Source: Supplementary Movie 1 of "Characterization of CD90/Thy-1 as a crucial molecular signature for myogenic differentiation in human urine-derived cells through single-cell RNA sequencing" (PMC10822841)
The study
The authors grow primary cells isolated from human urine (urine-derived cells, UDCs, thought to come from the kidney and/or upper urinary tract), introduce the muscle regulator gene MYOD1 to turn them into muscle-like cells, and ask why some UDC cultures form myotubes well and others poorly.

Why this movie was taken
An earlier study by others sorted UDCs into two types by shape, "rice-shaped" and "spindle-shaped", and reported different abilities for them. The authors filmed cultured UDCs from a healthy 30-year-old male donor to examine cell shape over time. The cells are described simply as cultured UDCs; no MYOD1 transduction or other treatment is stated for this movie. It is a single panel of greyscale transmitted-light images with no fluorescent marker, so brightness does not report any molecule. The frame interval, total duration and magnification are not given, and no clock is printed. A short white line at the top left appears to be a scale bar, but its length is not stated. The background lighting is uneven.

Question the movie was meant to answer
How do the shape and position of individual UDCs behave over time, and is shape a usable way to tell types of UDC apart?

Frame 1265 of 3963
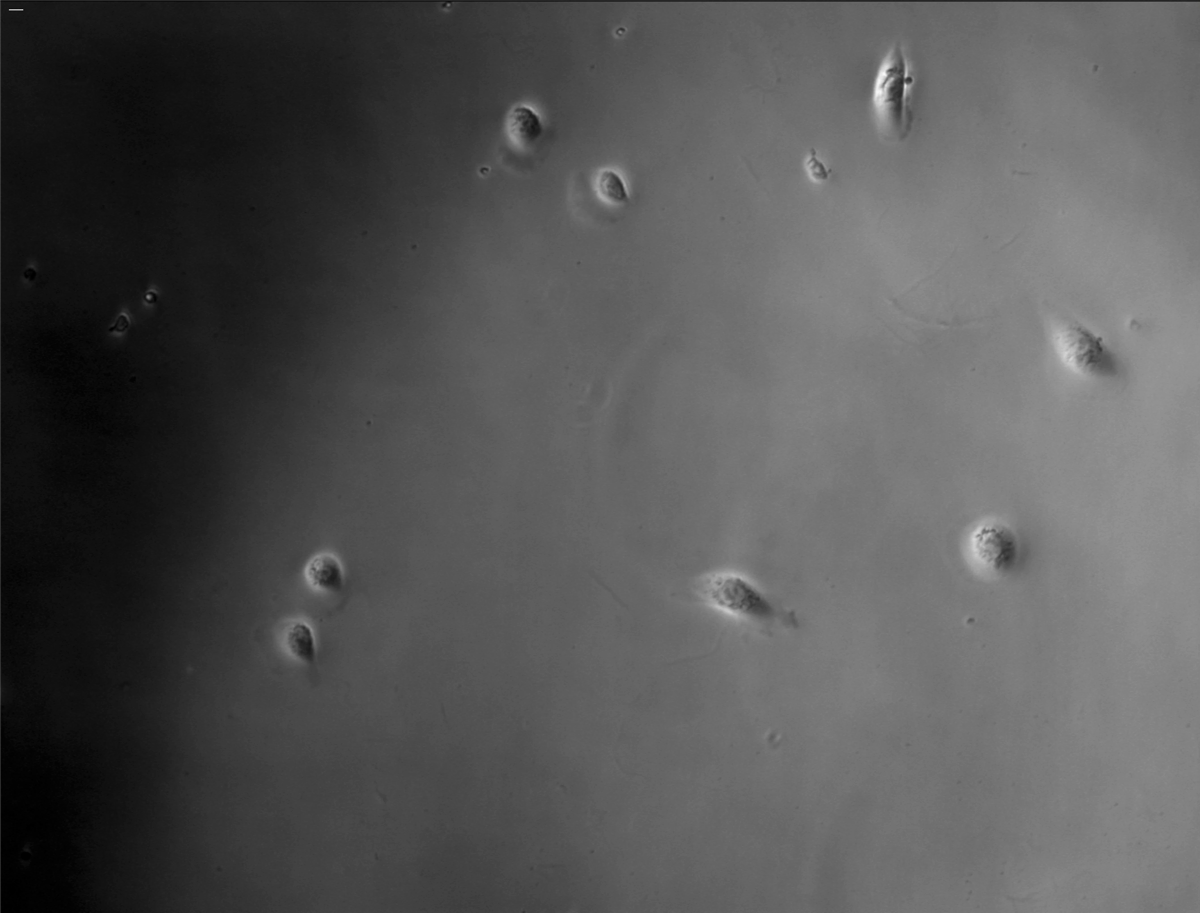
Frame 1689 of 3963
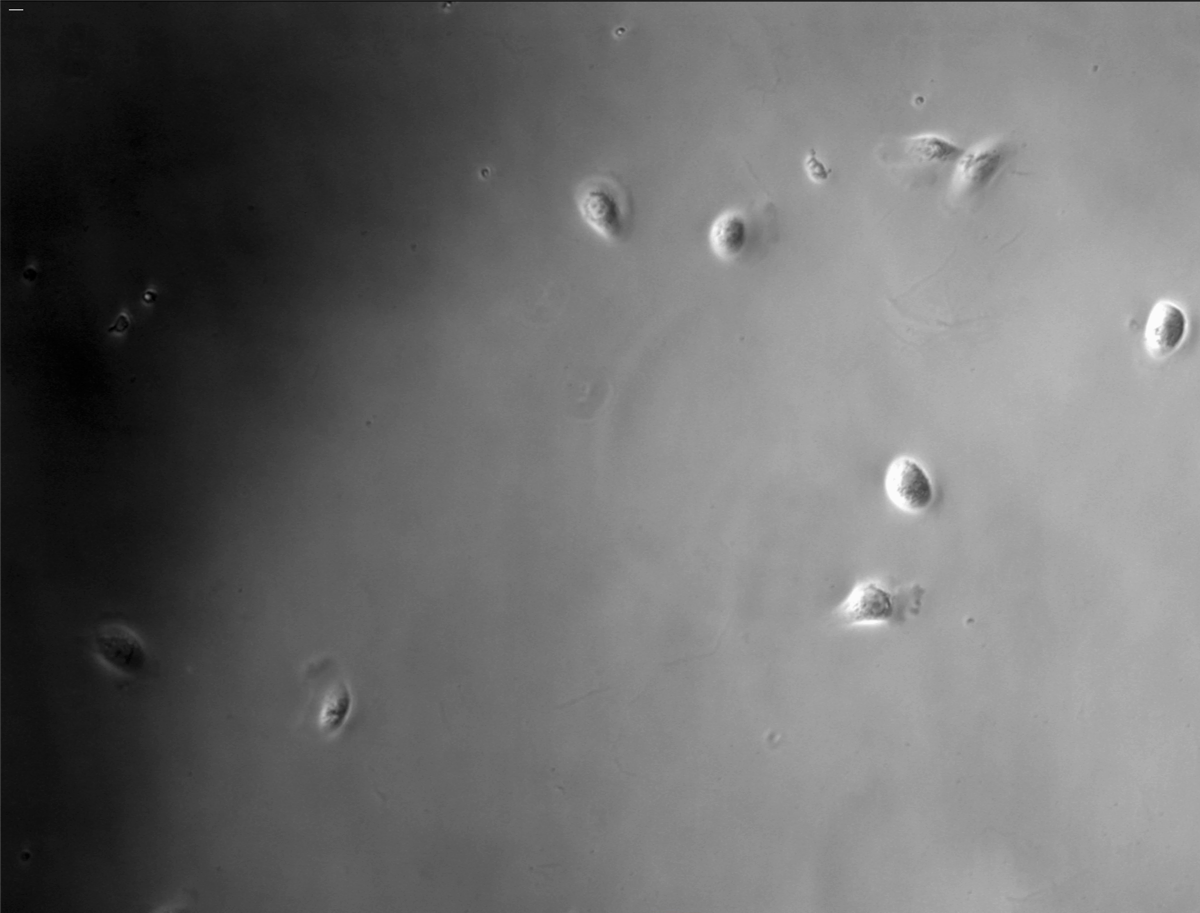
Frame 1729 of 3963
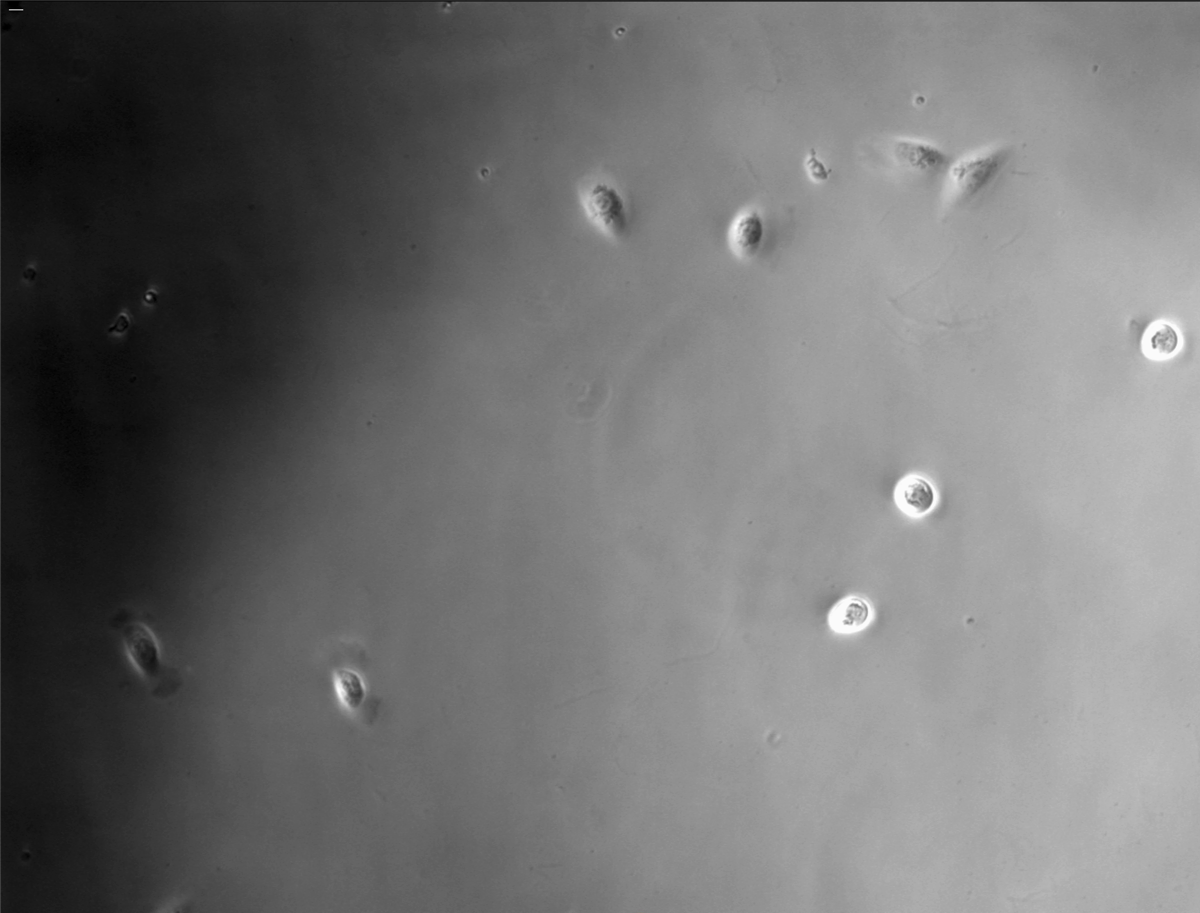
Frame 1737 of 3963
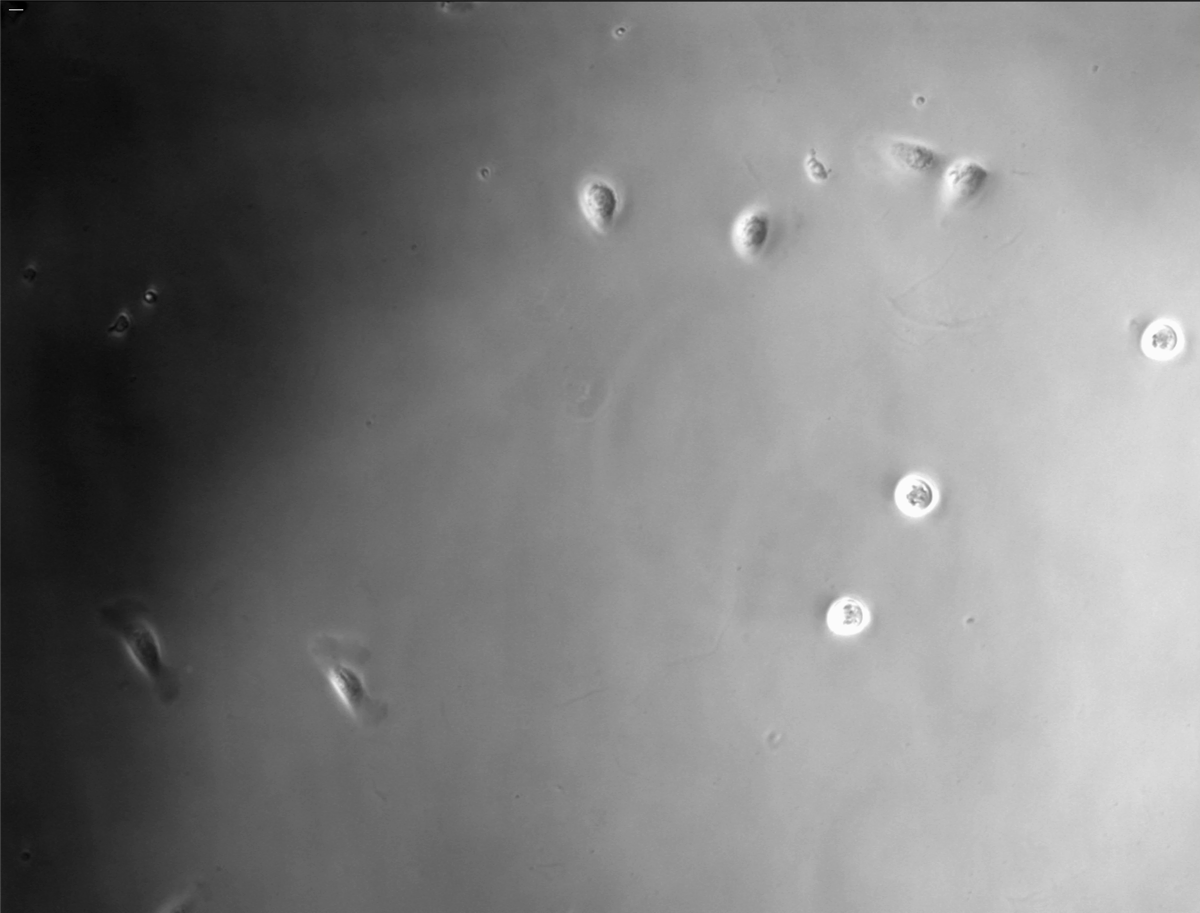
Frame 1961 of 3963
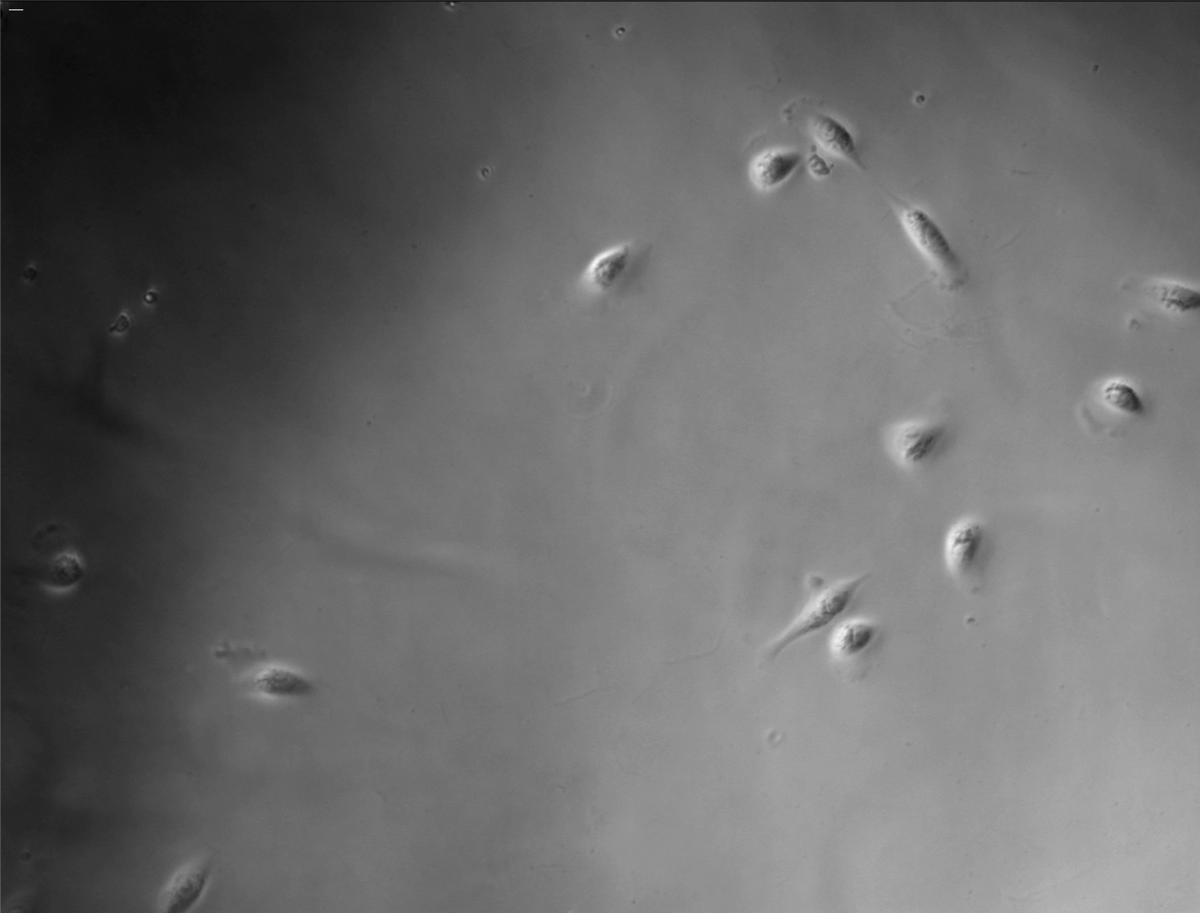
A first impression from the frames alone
A daughter rebuilds a spindle on almost the same axis and ground its mother occupied before mitosis. Seen: at 1471-1585 the mother is a long spindle lying on one diagonal. It shortens by 1689, is a sphere at 1729-1737 and divides by 1811. At 1924-1961 one daughter is again a long spindle with nearly the same direction and nearly the same lower end, while its sister stays compact beside it. The notes treat the sister difference as chance respreading and do not remark on the repeated axis. Established: in other cells, adhesion remnants and retraction fibres left at rounding can guide spindle orientation and respreading. Inference: old adhesions or deposited matrix could carry a shape through division, so spindle form would be partly a memory of place. A later spindle nearby has a different orientation, which argues against one simple scratch or groove. One event could be chance.

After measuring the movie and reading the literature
A daughter cell repeats its mother's direction once
After one urine-derived cell divided, one daughter stretched out in nearly the same direction and over about half of the same ground as its mother, but across eight measurable divisions this match was not clearly better than chance.

The question is whether a spindle shape can be carried through division by the ground a cell grew on. Two limits come first: the movie has no adhesion or matrix marker, so no mechanism can be tested, and across the measurable divisions the effect is not distinguishable from chance.

The event itself is real, once. The mother stretches on a diagonal, shortens, rounds at 1730-1751 and divides by 1765. By 1856-1912 one daughter is again a long spindle while its sister is round or compact. The axes agree to 5-7 degrees. The ground agrees in part. About half of the daughter's length lies on the mother's spindle, 49-60% against 38-43% for the same band turned through all angles. The lower third lies 53-69% on ground that the mother had left by frame 1646, before she became a sphere. An earlier test of mine suggested the daughter missed the footprint. It used a badly placed mother line, and I withdraw it.

Other divisions decide how much this means. I found ten, eight with a readable mother axis. Four of 14 daughters lie within 15 degrees of the mother. The mean difference is 35 degrees against 42 for shuffled pairs, p=0.14; without this event, p=0.20. Allowing 10 degrees of reading error, p ranges from 0.04 to 0.32, so a weak effect cannot be excluded. For ground, 7 of 12 other daughters exceed their rotated bands, with a mean excess of only 0.04. The same readings do detect the expected rule that cells divide along their long axis, p=0.004.

What sets the daughter's direction is untested. No fibre is visible at the reoccupied end while the cell is round, though thin ones could be missed. The daughter first pushes up, then down-left, beside the round sister. Deflection by the sister could apply here but fails as a rule: 6 of 17 daughters lie across the sister axis and 8 of 17 lie along it. A groove is unlikely, since a later spindle crosses the spot at a steep opposite angle.

The paper uses the movie only to show that shapes interconvert, and the figures opened do not show divisions. Shape memory through retraction fibres is published, as are matrix footprints that guide cells. What remains is one suggestive event, most simply a chance match on ground the mother had just crossed.

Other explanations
(1) Known retraction-fibre or mitotic-adhesion memory, about 25%. For: mother axis predicts division axis (p=0.004); in division J the lower daughter spreads towards the mother's left-behind tail remnant. Against: no fibre seen at the target's lower end at 1646-1765; division axis does not predict daughter axis (44.1 versus 44.4 deg, p=0.48). Thin fibres may be unresolved.
(2) Matrix left on the mother's earlier track, about 13%. For: the daughter's lower third lies 53-69% on ground left more than 180 frames before; such footprints are known in MDCK cells. Against: weak repeat in other daughters; no marker.
(3) The round sister deflecting the spreading daughter, possible in this event (71 deg to the sister axis) and not exclusive of the others, but it FAILED as a general rule: 6 of 17 daughters at 60 deg or more, 8 of 17 at 30 deg or less, mean 39.
(4) Groove, under 5%: a later spindle crosses the same ground at a steep opposite angle, 2948-3060.
(5) Duplicated or spliced frames, under 2%.

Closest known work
PMC7614879 (opened; MCF10A and Ras): daughters respread along retraction fibres and reoccupy the mother's interphase footprint, measured by Jaccard similarity; lost when fibres are severed, with higher motility as a suggested contributor. Same: shape memory through mitosis. Differs: here a single daughter of a motile cell covers about half of ground, part of it left before rounding. What is left as new: at most this cell type and that timing, in one event.
PMC8257581 (opened; MDCK): deposited fibronectin and laminin footprints attract later movement. Same: memory of place. Differs: migration, not division.
PMC4910015, PMC7521479 and PMC4931277 (abstracts only): mother shape or adhesion sets spindle orientation or biases daughter fate.

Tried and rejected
My earlier claim that the daughter misses the mother's footprint did not survive real masks and is withdrawn. A first re-check gave even higher overlap with the 1506-1625 union (64-81%, top 3-14% of angles). Sister deflection as a general rule failed. Mother axis just before rounding, and division axis, do not predict daughter axis (p=0.43, 0.48). Automatic angles were unreliable where shading, merged sisters or the frame edge intruded (G, I, J), so the population test uses axes read by eye, not blinded. Texture in the vacated tail band was inconclusive. One segmentation run gave no output. Divisions B and H had no usable mother axis.

